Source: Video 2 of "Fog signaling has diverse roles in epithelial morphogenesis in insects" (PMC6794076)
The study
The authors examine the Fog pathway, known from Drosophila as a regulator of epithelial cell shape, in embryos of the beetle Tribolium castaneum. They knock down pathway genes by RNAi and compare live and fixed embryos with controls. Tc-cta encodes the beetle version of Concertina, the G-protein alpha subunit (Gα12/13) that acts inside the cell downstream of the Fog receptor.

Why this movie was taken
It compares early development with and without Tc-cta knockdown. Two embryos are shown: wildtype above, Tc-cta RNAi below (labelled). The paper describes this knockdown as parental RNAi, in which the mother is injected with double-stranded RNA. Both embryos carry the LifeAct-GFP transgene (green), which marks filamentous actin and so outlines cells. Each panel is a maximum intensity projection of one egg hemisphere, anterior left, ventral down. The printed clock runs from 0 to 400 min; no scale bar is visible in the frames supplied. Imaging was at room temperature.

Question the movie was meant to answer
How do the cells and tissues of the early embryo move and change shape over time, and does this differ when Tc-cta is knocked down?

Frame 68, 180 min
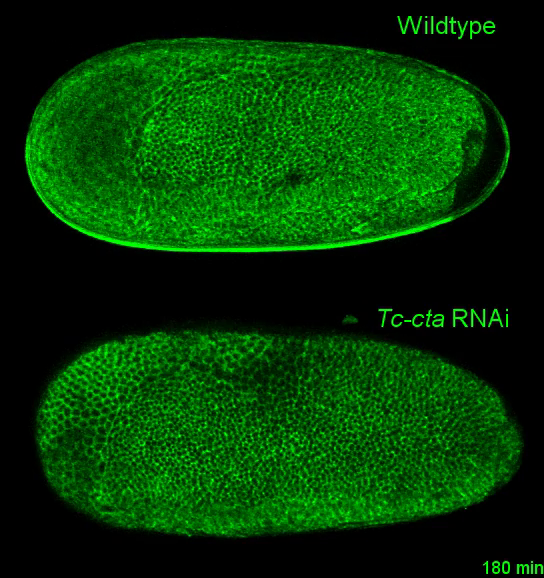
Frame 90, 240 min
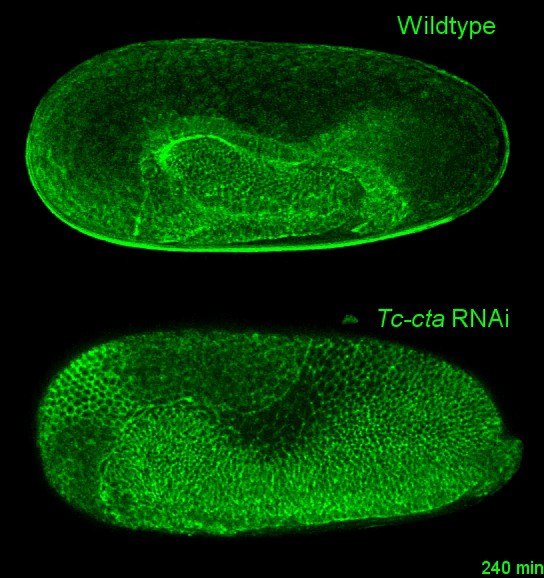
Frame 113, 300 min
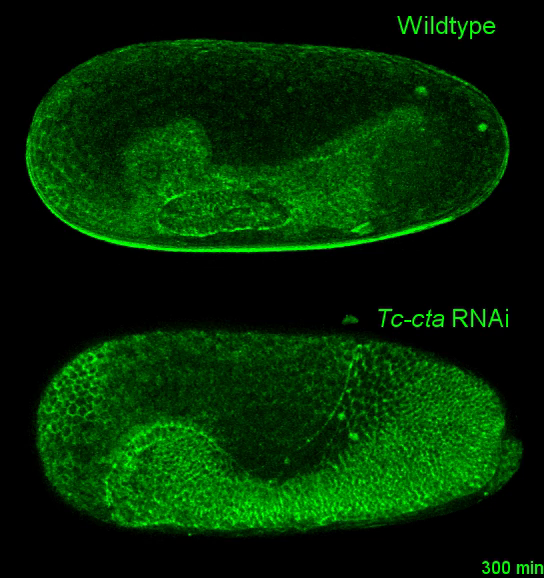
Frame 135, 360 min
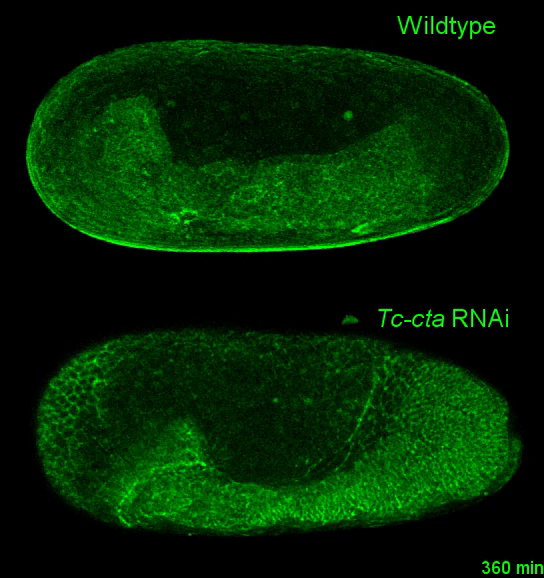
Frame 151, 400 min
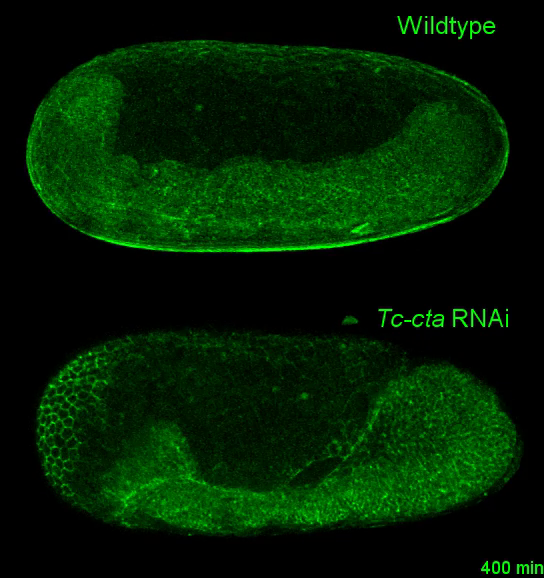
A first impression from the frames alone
Knockdown serosa splits into two persistent cell states with a sharp boundary, compact honeycomb cap against very thin cells. Seen: serosal cells lose strong outlines first ahead of the head (by about 180 min) and then dorsally (about 200-240 min). An anterior-dorsal cap between these patches keeps crisp polygonal borders to 400 min and its cells enlarge only somewhat. From about 220 min the change from compact to thin takes only a few cell widths instead of grading smoothly. Wildtype serosa thins without leaving such a cap. Inference: flattening may be an all-or-none mechanical switch (yielding) that Concertina normally synchronises. Each thin patch borders the condensing rudiment, so without the pathway only cells under external pull may cross the threshold.

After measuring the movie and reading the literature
Knockdown egg membrane keeps a compact front cap
In one beetle embryo with reduced Concertina, cells at the front of the outer egg membrane stay small and crisply outlined beside cells whose outlines have faded, which fits the uneven flattening already published for this pathway and does not show an all-or-none switch.

Height, membrane outline, fate and force cannot be read from this movie, and it shows one Tc-cta embryo. The first reader's switch is therefore untested, and the measurements that could be made do not favour it.

The serosa, the outer cell sheet of the beetle egg, starts as an anterior cap and flattens to cover the egg. In this knockdown a compact cap stays at the front to 400 min; its cells grow only from about 61 to 85 square pixels. Its ventral edge is sharp in the actin outlines: about one cell wide or less, passing a fixed criterion in 5 of 8 frames, against 1 of 16 in control tissue, 4 of 63 in the second Tc-cta embryo and 7 of 49 in wildtype. The criterion was set after seeing the data, and another set of Video 7 windows passes in 2 of 5. The dorsal edge passes in only 1 of 6, and raw brightness changes broadly across the ventral edge. The movie has just 21 distinct images.

What changes sharply is thus outline contrast. Whether it marks a change of cell shape is unknown. Wildtype serosa also loses anterior outlines, and in Video 7 outlines fade and return on spread cells. In the faint anterior-ventral patch, 5 of 20 tracks were reliable; 4 of those 5 regained at least 0.85 of cap contrast, but none by frame 142. The recovery rests on the last two images, when the cap also sharpens, so focus may contribute. Two-component fits occur in all three embryos and do not separate them.

Small anterior serosal cells recur in 3 of 3 usable knockdown movies, where by eye they grade in size.

The paper already holds the core. For Tc-fog it plots smaller anterior and larger posterior serosal cells as a continuous ramp and argues that the rudiment pulls while Fog evens the response. Figure 2 and its supplements 1 and 3 show Tc-cta embryos, including closely spaced anterior nuclei, without comment on a cap. Uneven spreading and dorsal tension were later measured in wildtype, and a row-by-row flattening wave is known in Drosophila.

The best reading is the published under-spreading, seen through fading actin outlines. Left as new is a narrow outline edge in one embryo, with a possible late recovery. A local optical cause is not excluded. Imaging actin and membrane together, with sections, in several Tc-cta embryos would decide it.

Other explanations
A. All-or-none mechanical yielding synchronised by Concertina. For: sharp ventral edge (5 of 8 frames); faint areas border the rudiment; the source suggests the rudiment pulls and Fog evens the response. Against: Tc-fog cell area is a continuous ramp (Fig. 9D); Video 7 grades by eye; two-component fits are not specific to the knockdown. Force not tested. About 0.1.
B. Optical or depth cause for the sharpness (curved pole, projection, contact with glass). For: the ventral edge is nearly stationary (y 432 to 417) and straight; late sharpening of the whole pole. Against: the dorsal edge moves through tissue; cap contrast is steady for most of the movie. About 0.2.
C. Cap of different fate. No marker in the movie; the cap lies in the anterior serosal domain. About 0.03.
D. Delay only: cap area still rises to the end. Not excluded and compatible with the best explanation.

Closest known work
PMC6794076 (source, opened): nearest. Same tissue, pathway, compact anterior serosa and pulling-plus-Fog idea; differs in that area is measured for Tc-fog with a membrane label and is graded. Left as new: only the narrow LifeAct outline edge in 1 Tc-cta embryo and its possible late recovery.
PMC7645651 (opened in passages): wildtype Tribolium LifeAct serosa, uneven spreading (ventral cells 29% smaller) and rising dorsal tension by laser cuts; no knockdown and no cap in the passages read.
PMC4359740 (opened in passages): Drosophila follicle cells flatten in a row-by-row wave with junction disassembly; different tissue and signal.
PMC11001887 (search abstract only): expansion wave in Drosophila oogenesis.

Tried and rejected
Mixture test for two states: first wildtype window left the egg; repeated inside the egg it favours two components in frames 59-97 too, so it does not separate genotypes. Dorsal edge width: 1 of 6 frames passes. Profile fits of raw intensity across the ventral edge gave broad widths of 40-104 px in most frames, so only outline contrast, not brightness, is sharp. Thin-cell area: not measurable. Inner-patch recovery: 0 of 5 tracks at x 88, none reliable. Wildtype outline recovery at about 300 min: visible by eye, but its 0.168 equals the very dim wildtype dorsal window, so not claimed. Search for bimodal squamous states found nothing relevant.

